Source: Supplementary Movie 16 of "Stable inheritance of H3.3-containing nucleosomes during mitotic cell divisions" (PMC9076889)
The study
The authors label existing (parental) histones H3.1 or H3.3 in living mouse embryonic stem cells and follow them through the cell cycle, to test what happens to old histones around DNA replication and division, and whether certain replication proteins and histone chaperones matter.

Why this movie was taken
It is the wild-type case of a set that also films mutants. The cells carry H3.3 with a SNAP tag, labelled for 30 min with 647-SiR dye, washed, and filmed at least 4 h later, so the dye marks only H3.3 made before the wash. They also carry mAG-geminin, a cell cycle reporter that is high in S and G2 and low in late mitosis and G1. Left panel, green: mAG-geminin. Right panel, magenta: 647-SiR-labelled H3.3-SNAP. By the methods, frames are 20 min apart for up to 16 h, each a maximum projection of a 21 µm deep stack (3 µm steps); no clock is printed. Scale bar 10 µm.

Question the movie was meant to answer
How do the labelled H3.3 signal and the geminin signal behave over time in wild-type cells as the cell cycle proceeds?

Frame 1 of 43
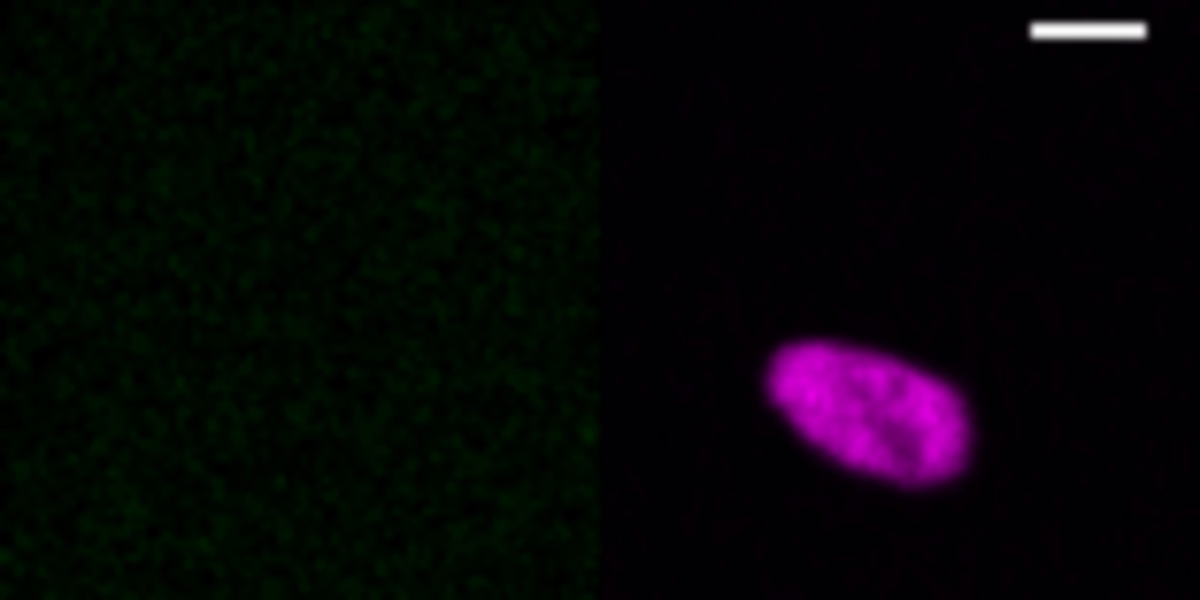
This mouse embryonic stem cell carries a fixed cohort of old H3.3, and the question is whether its chromatin keeps that cohort through replication and division. H3.3 is the variant that chaperones such as HIRA and DAXX can deposit outside DNA replication. Because SNAP binds its dye covalently, H3.3 made after the wash stays dark, so the labelled pool can be kept, lost or shared between daughters but not replenished. In other work, nucleosomes are disrupted ahead of the replication fork and their parental histones are passed to the daughter strands with help from histone-binding replisome proteins and chaperones; the mutants in this set test such factors. mAG-geminin supplies the timing: APC/C marks the reporter for destruction from late mitosis through G1, and it accumulates once APC/C is restrained near S-phase entry. It stands in for APC/C activity rather than for the cell's own geminin, which in other work partly persists through G1 in mouse embryonic stem cells (PMC3083515).

The cell is now most likely in G1. Its nucleus is intact and oval, with no condensed chromosomes, and mAG-geminin is not detectable above background. Labelled H3.3 fills the nucleus and little appears outside it, as expected if most is held in chromatin. The signal is uneven, with weaker patches that are probably nucleoli or H3.3-poor chromatin, though a projection through the full depth blurs such detail.

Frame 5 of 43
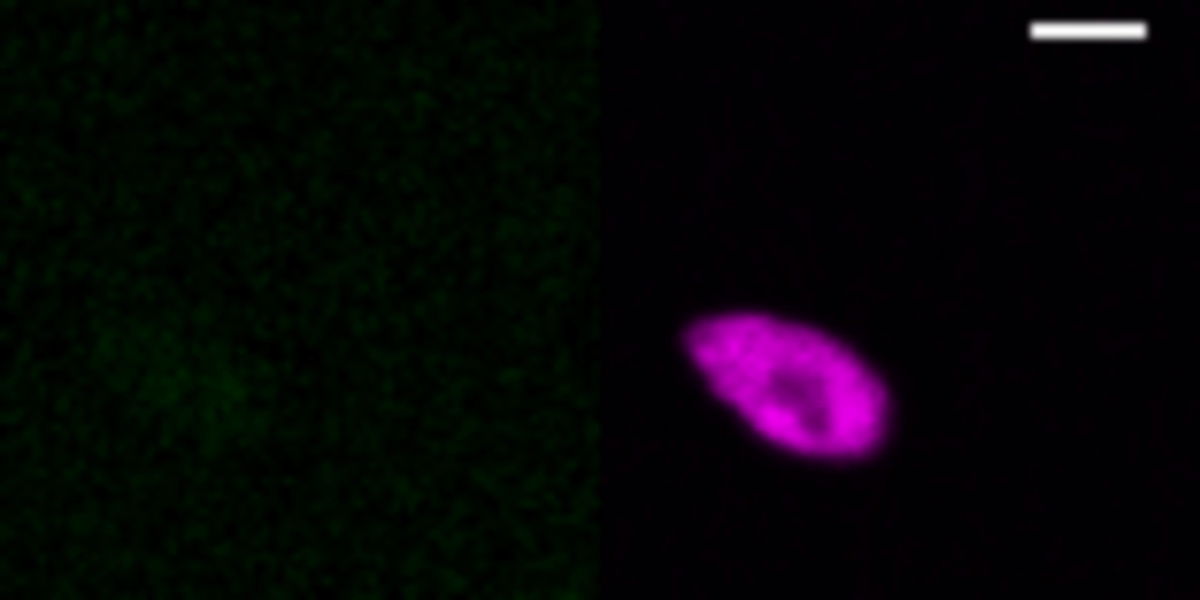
The cell is probably passing from G1 into S phase. mAG-geminin is now just detectable over the nucleus, at most hinted at one frame earlier and absent before that, about 80 min into filming. This probably means that APC/C-Cdh1 has been switched off, so newly made geminin is no longer destroyed and begins to build up. That supports the earlier G1 reading. Because the reporter must accumulate before it can be seen, it dates S-phase entry only roughly, and the frames do not show replication itself.

The old H3.3 stays in the nucleus with no clear loss; its brightness varies between frames without a trend, and its sum over the nucleus stays within a few per cent of the start. Eviction and degradation of labelled histones, or bleaching of the dye, would lower that sum, so chromatin has probably kept its cohort so far. The H3.3-poor region is now a clearer central gap, probably nucleoli turned into better view. The nucleus also drifts and briefly tapers at one end, probably because the cell is crawling and its cytoskeleton is pulling on a soft nucleus.

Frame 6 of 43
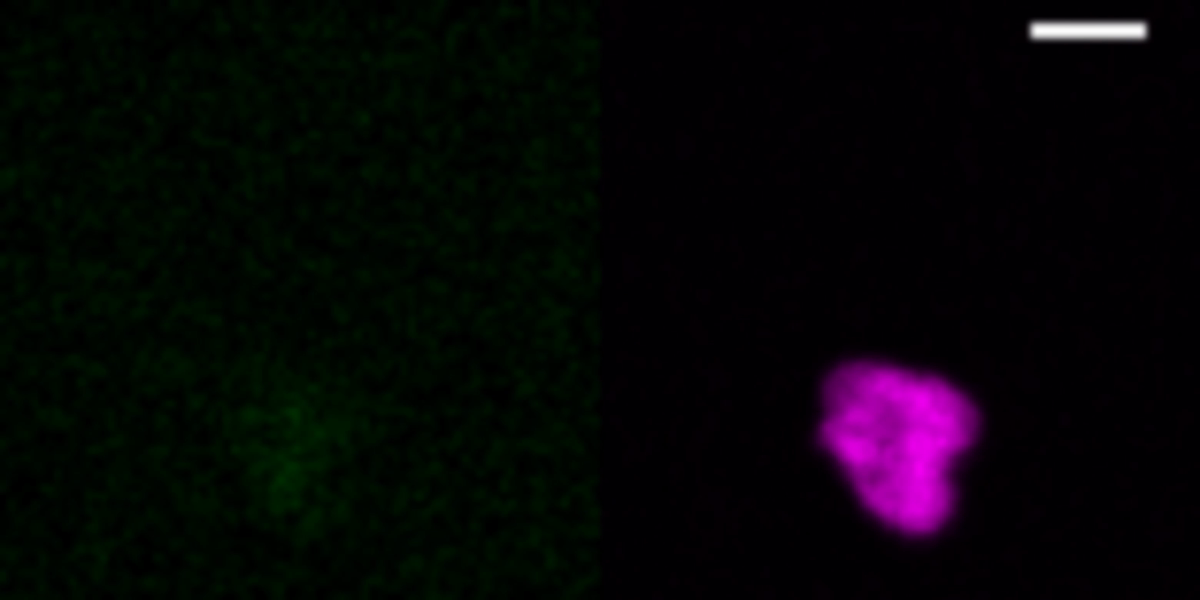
The cell has moved, and its nucleus has been pushed along and reshaped: in 20 min it travels about 10 µm, roughly its own width, and goes from a smooth oval to a shorter, lobed form with an indentation on one side. This is probably cytoskeletal force, or contact with unlabelled neighbours, acting on a nucleus that in embryonic stem cells is soft because it has little lamin A. It is not mitotic entry, since the old H3.3 still fills a broad, mottled nucleus without condensing into chromosomes.

mAG-geminin travels with the nucleus and is perhaps slightly stronger. That co-movement confirms that the faint signal is real nuclear reporter and fits a cell at or just past S-phase entry, with geminin only beginning to build up.

The labelled H3.3 stays about as bright, so chromatin shows no obvious loss of its old histones. The central H3.3-poor gap is now less distinct, probably because the nucleus has turned and chromatin overlies the nucleoli in the projection.

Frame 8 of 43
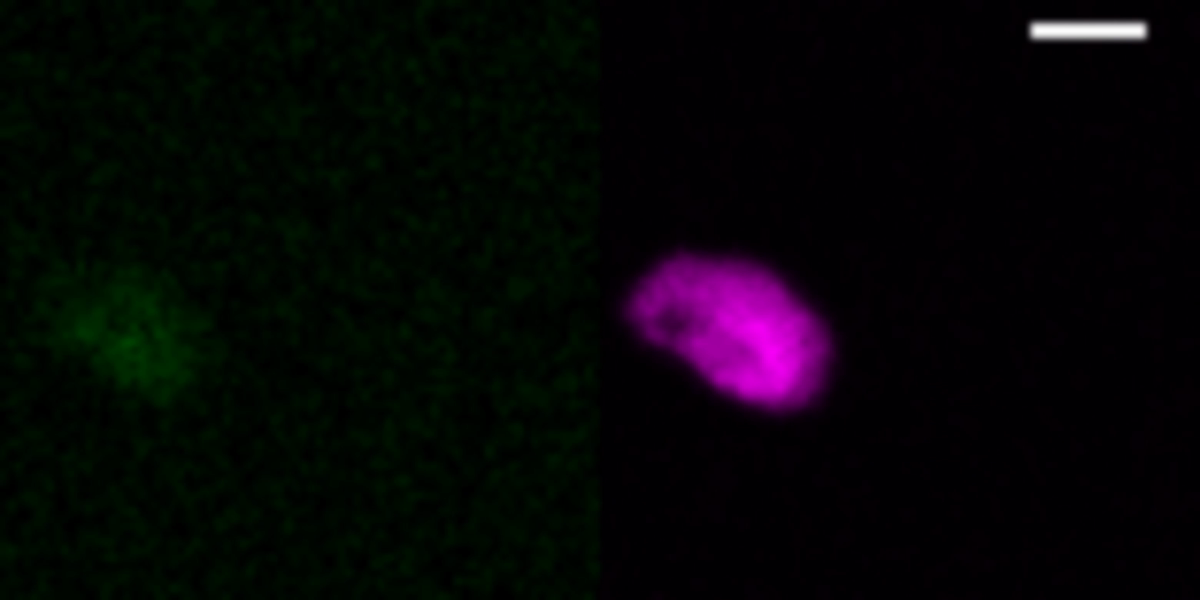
The cell is most likely now in early S phase. mAG-geminin has climbed over these 40 min from barely visible to a clear nuclear signal, which is what continued accumulation with APC/C-Cdh1 off would give. This strengthens the reading that the faint signal at frame 5 was the start of the rise.

The nucleus relaxes its deep indentation to a shallow dip within 20 min and becomes a longer oval, so the lobed shape was a reversible deformation. It is then carried about 15 µm in the next 20 min, after moving only about 3 µm in the first 20, so the cell moves in bursts.

Old H3.3 remains nuclear with no obvious overall loss, even as replication probably gets under way. It is now weaker at the leading end, around a dark, probably nucleolar gap, and stronger at the rear. A tilted or unevenly thick nucleus explains this more simply than histones relocating in 20 min.

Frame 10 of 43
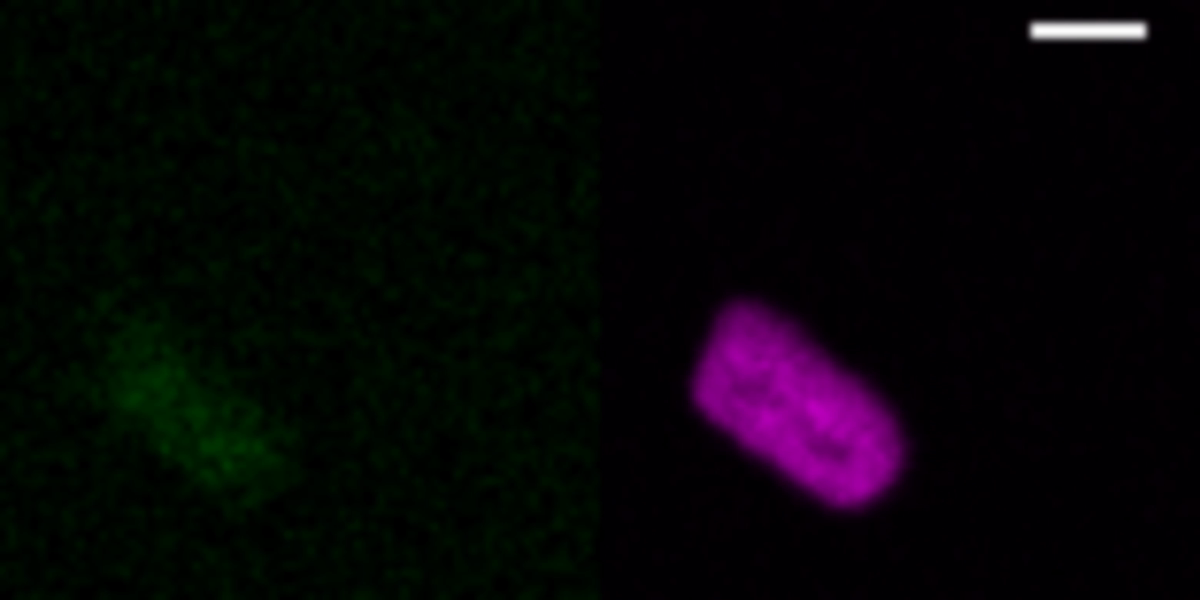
The cell is probably still in early S phase. Its mAG-geminin stays nuclear and at about the same brightness over these 40 min, but the nucleus covers about a fifth more area, so its geminin content has probably kept rising slowly. APC/C-Cdh1 presumably remains off.

The cell reverses direction, and its nucleus moves about 3 µm and then 7 to 8 µm toward its former rear. On the way the nucleus bends and narrows at the front, then widens into a long, blunt-ended block, again the behaviour of a soft nucleus under cytoskeletal force or neighbour contact.

Old H3.3 becomes more even and its brightest end dims as the nucleus spreads. H3.3 summed over the nucleus does not fall, so the dimming is chromatin spreading as the nucleus flattens or levels out, not histone loss. This supports reading the earlier asymmetry as tilt or thickness. Two weaker patches, one toward each end, are probably nucleoli.

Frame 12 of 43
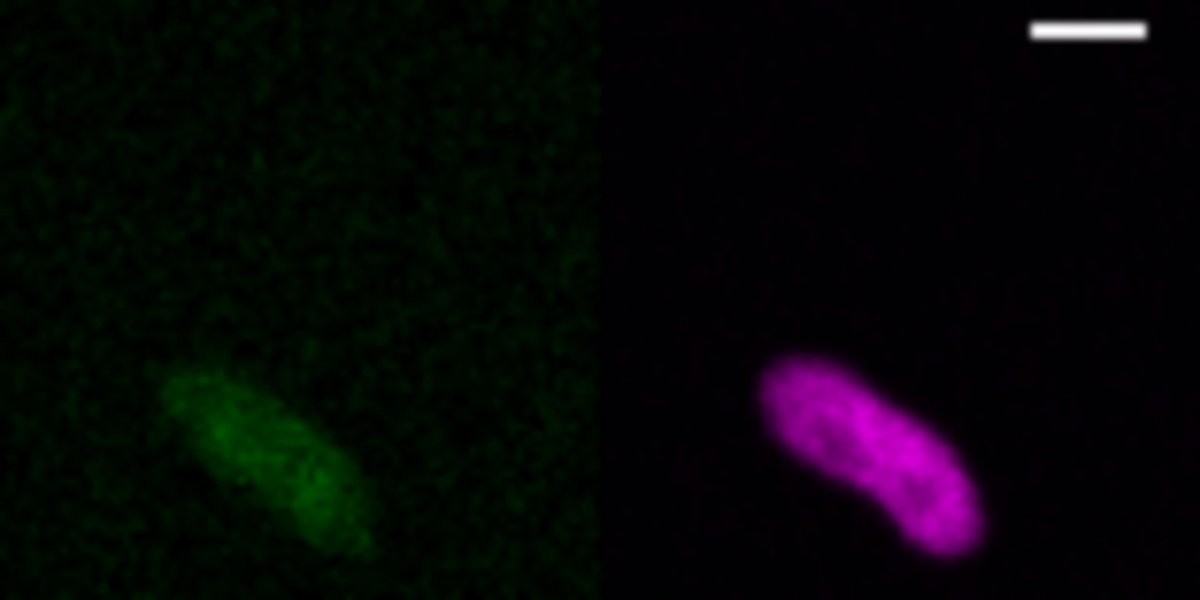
The cell goes on building up geminin and is moving further into S phase. mAG-geminin is now clearly brighter and fills the nucleus to its ends, its nuclear sum nearly doubling in 40 min, with rather more of the rise in the second 20 min. The nucleus has also narrowed, which concentrates any nuclear protein in projection, but geminin brightens far more than H3.3, so most of the gain is probably real accumulation with APC/C-Cdh1 still off.

Old H3.3 brightens as the nucleus goes from a wide block to a slim oval, while its sum over the nucleus stays the same. Because the labelled pool cannot be replenished, this must reflect chromatin packed into a narrower, probably thicker nucleus. It strengthens the reading that the earlier dimming was spreading, not histone loss. The two H3.3-poor patches keep their places toward opposite ends, as nucleoli would.

The nucleus barely shifts at first, then moves about 6 µm along its long axis while bending inward on one side, again a burst of movement with deformation.

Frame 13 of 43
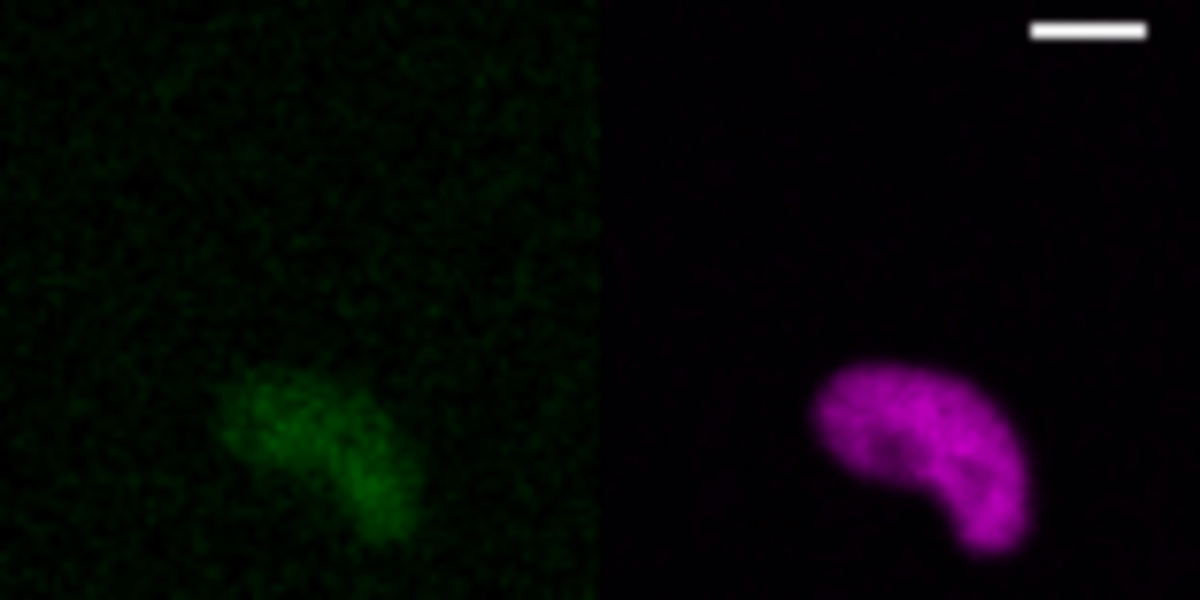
The cell's nucleus is now being bent sharply: within 20 min the shallow inward curve of the last frame deepens into a comma shape, with one end broadened and the other a narrower lobe. The nucleus as a whole shifts about 5 µm, but the narrow tip advances less than the broad end, so the nucleus folds rather than simply sliding. The cell is probably squeezing or steering it around an obstacle, perhaps an unlabelled neighbour in the concavity, though the frames do not show what applies the force.

Old H3.3 dims slightly as the broad end spreads, reversing part of the brightening seen when the nucleus was slim. This again fits chromatin spreading better than histone loss. The two H3.3-poor patches persist, one in each half, and the one in the broad end is clearer, as expected of nucleoli under a thinner layer of chromatin.

mAG-geminin stays nuclear at about the same level, so the cell probably remains in S phase with APC/C-Cdh1 off.

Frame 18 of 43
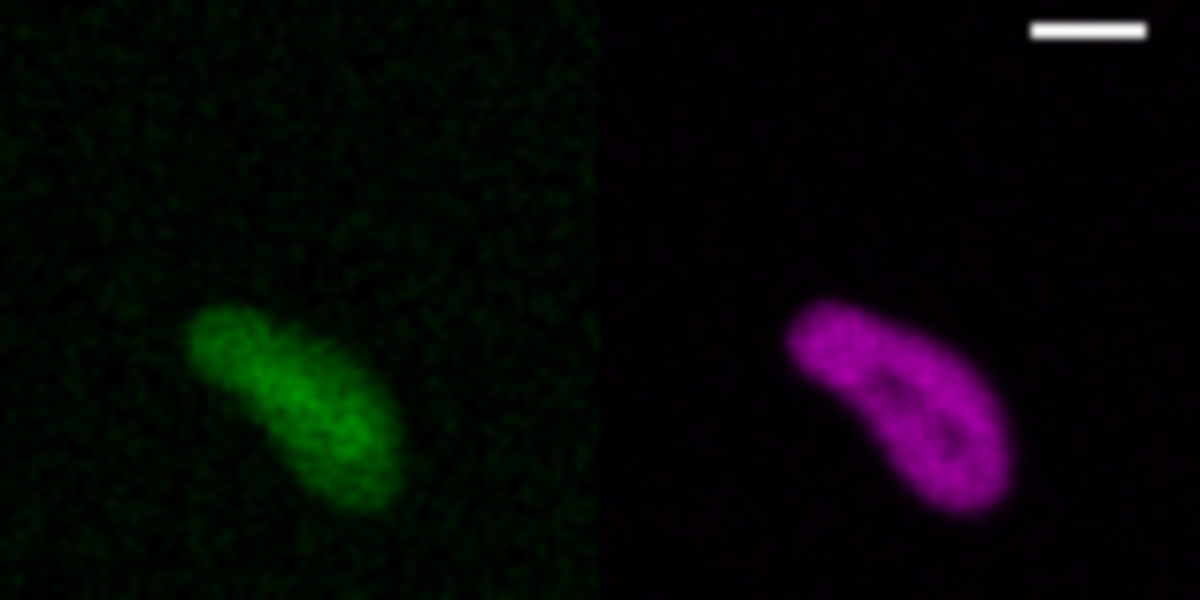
The cell is building up geminin faster and is probably well into S phase. mAG-geminin stays near its earlier level for about 20 min, brightens clearly by 40 min, and climbs on to roughly double over the whole interval, ending well above any previous level. H3.3 does not brighten with it, so this rise cannot be explained by a thicker nucleus; newly made geminin is most likely accumulating with APC/C-Cdh1 still off. It cannot separate S phase from G2.

The sharp bend springs back into a compact block within 20 min, then the nucleus lengthens again into a gentle curve with its broad and narrow ends exchanged. After an initial shift of about 4 to 5 µm it stays nearly in place, so reshaping continues without much travel.

Old H3.3 remains nuclear around the two probable nucleoli. It dims by only about 4%, while the nucleus covers slightly more area and the H3.3 summed over it is unchanged. Chromatin spread over a slightly larger nucleus is therefore enough to explain the dimming, with no sign of histone loss even as replication probably proceeds.

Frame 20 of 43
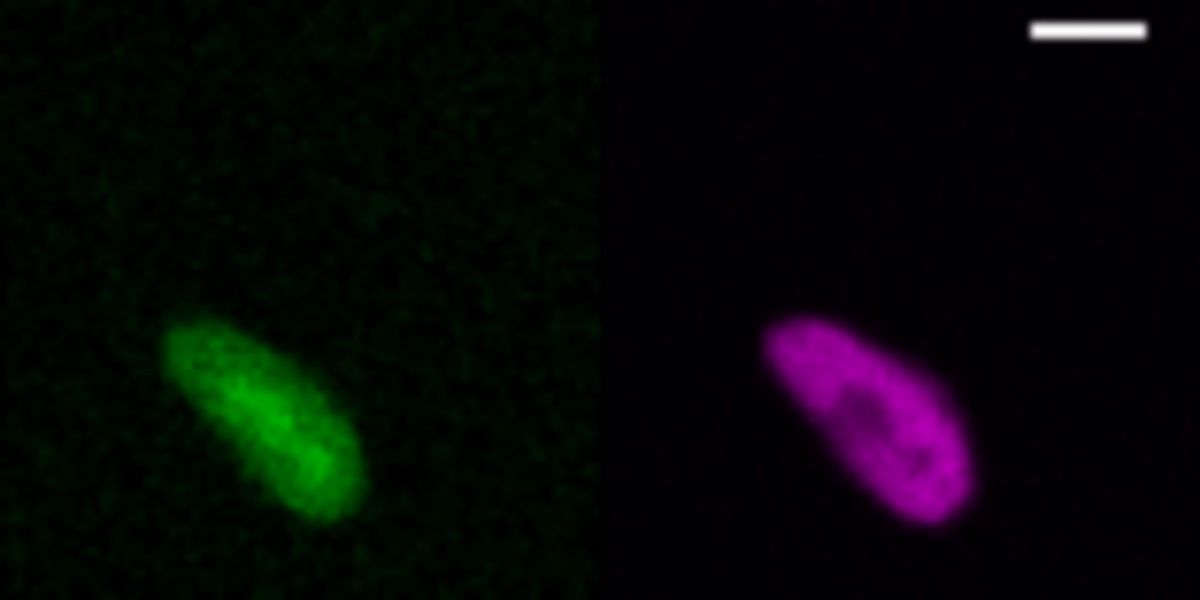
The cell is still building up geminin and is probably deeper in S phase, though late S and G2 would look alike. mAG-geminin brightens again over these 40 min, more than H3.3 does, so compaction of the nucleus is unlikely to explain all of the gain. APC/C-Cdh1 presumably remains off.

Old H3.3 stops dimming and, if anything, recovers slightly along the convex side. A pool that cannot be replenished cannot regrow, so at least part of the earlier dimming was probably shape or focus rather than histone loss or bleaching.

The nucleus relaxes from a curve into a nearly straight, tapered oval while shifting only about 3 µm. As the concave side fills out, the H3.3-poor patch beside it becomes larger and clearer. mAG-geminin is bright there, so the nucleus is not simply thin at that spot; this supports a chromatin-poor compartment, probably a nucleolus, turned into better view.

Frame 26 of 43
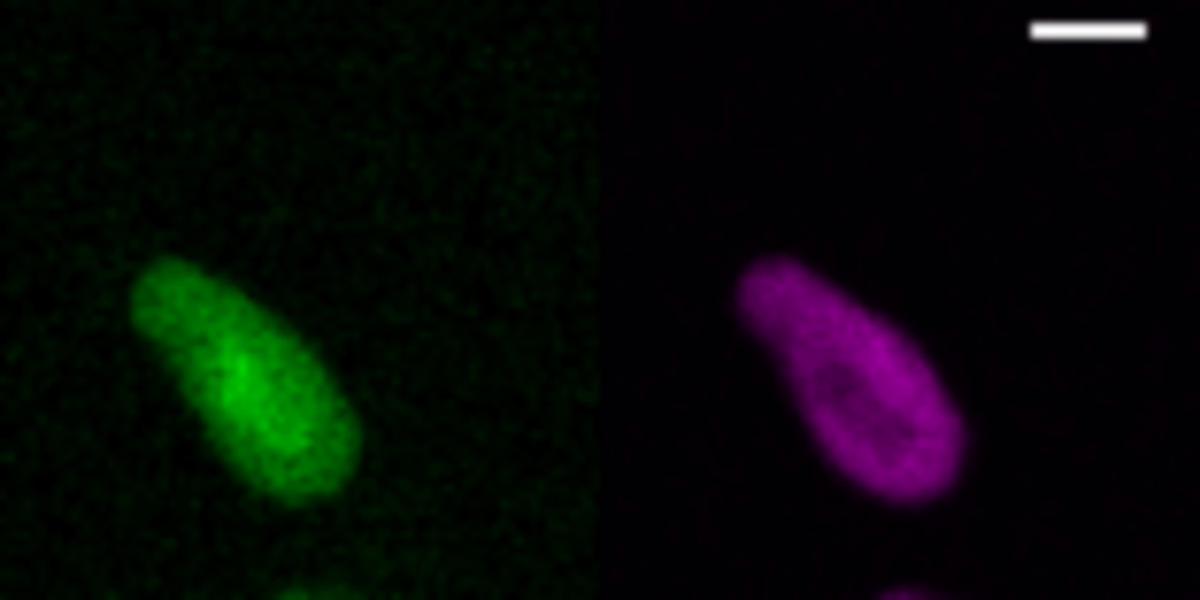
The cell is probably moving from S phase toward G2, with its nucleus growing. Over these 120 min the nucleus lengthens by a few micrometres and covers almost a fifth more area. mAG-geminin still brightens, by about a fifth and mostly in the first 40 min, so its sum over the nucleus rises by over 40%. Geminin is thus still accumulating, if more slowly than before, and APC/C-Cdh1 is presumably still off.

Old H3.3 dims gradually and does not rebound as the nucleus narrows again at the end. Its sum over the nucleus falls only about 3%, so nearly all of the dimming is a fixed pool spread through a larger nucleus, now probably holding unlabelled new histones too; any bleaching or loss is small. The signal stays confined to the nucleus, with no condensed chromosomes.

The nucleus broadens at first, then one end is pinched into a narrow, dimmer lobe before the neck eases. It shifts mainly in the last 40 min, about 3 µm toward that lobe. The two H3.3-poor patches now look like one longer gap, probably nucleoli overlapping or fusing. A second nucleus positive for both markers is just entering the field.

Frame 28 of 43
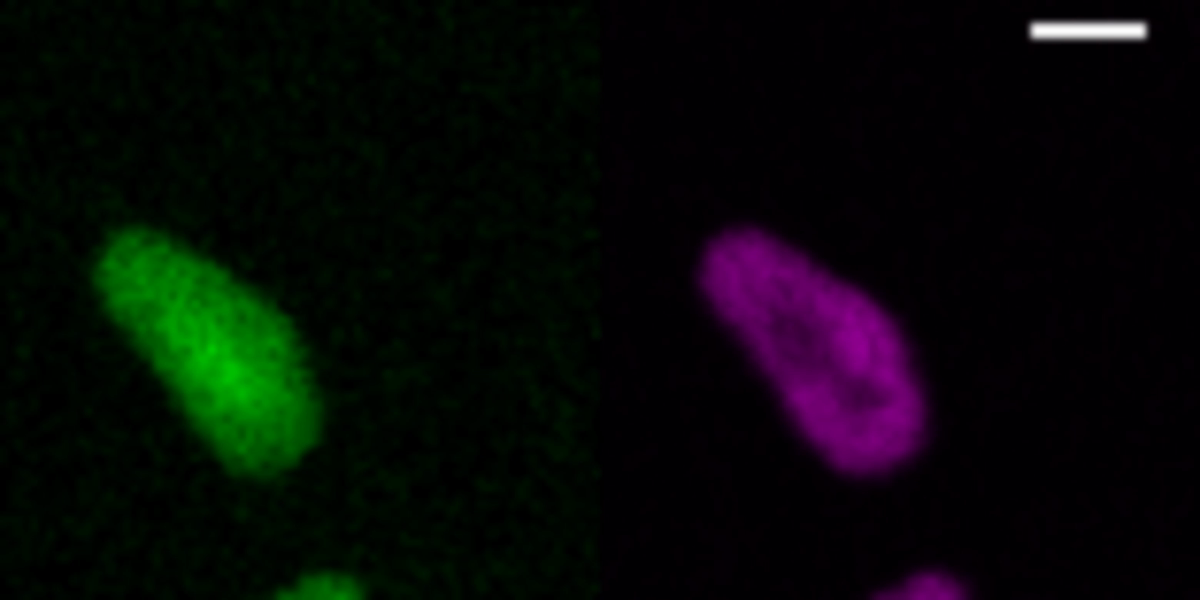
The cell probably remains in late S or G2, with no sign yet of mitotic entry. mAG-geminin holds at about the same level over these 40 min, so APC/C-Cdh1 is presumably still off, and old H3.3 stays in an intact nucleus without condensing into chromosomes.

The nucleus bends inward on one side in the first 20 min, then springs nearly straight in the next 20. Old H3.3 follows the shape: it brightens along the convex side during the bend and fades there as the nucleus straightens, while the formerly pinched, dimmer lobe comes to match the rest. Shifting nuclear thickness explains this better than histones moving or being lost. The whole nucleus advances steadily toward that lobe, by about 2 µm in each 20 min.

Two H3.3-poor patches are again distinct, separated by H3.3-rich chromatin. The single gap at frame 26 was therefore more likely overlap in projection than nucleolar fusion.

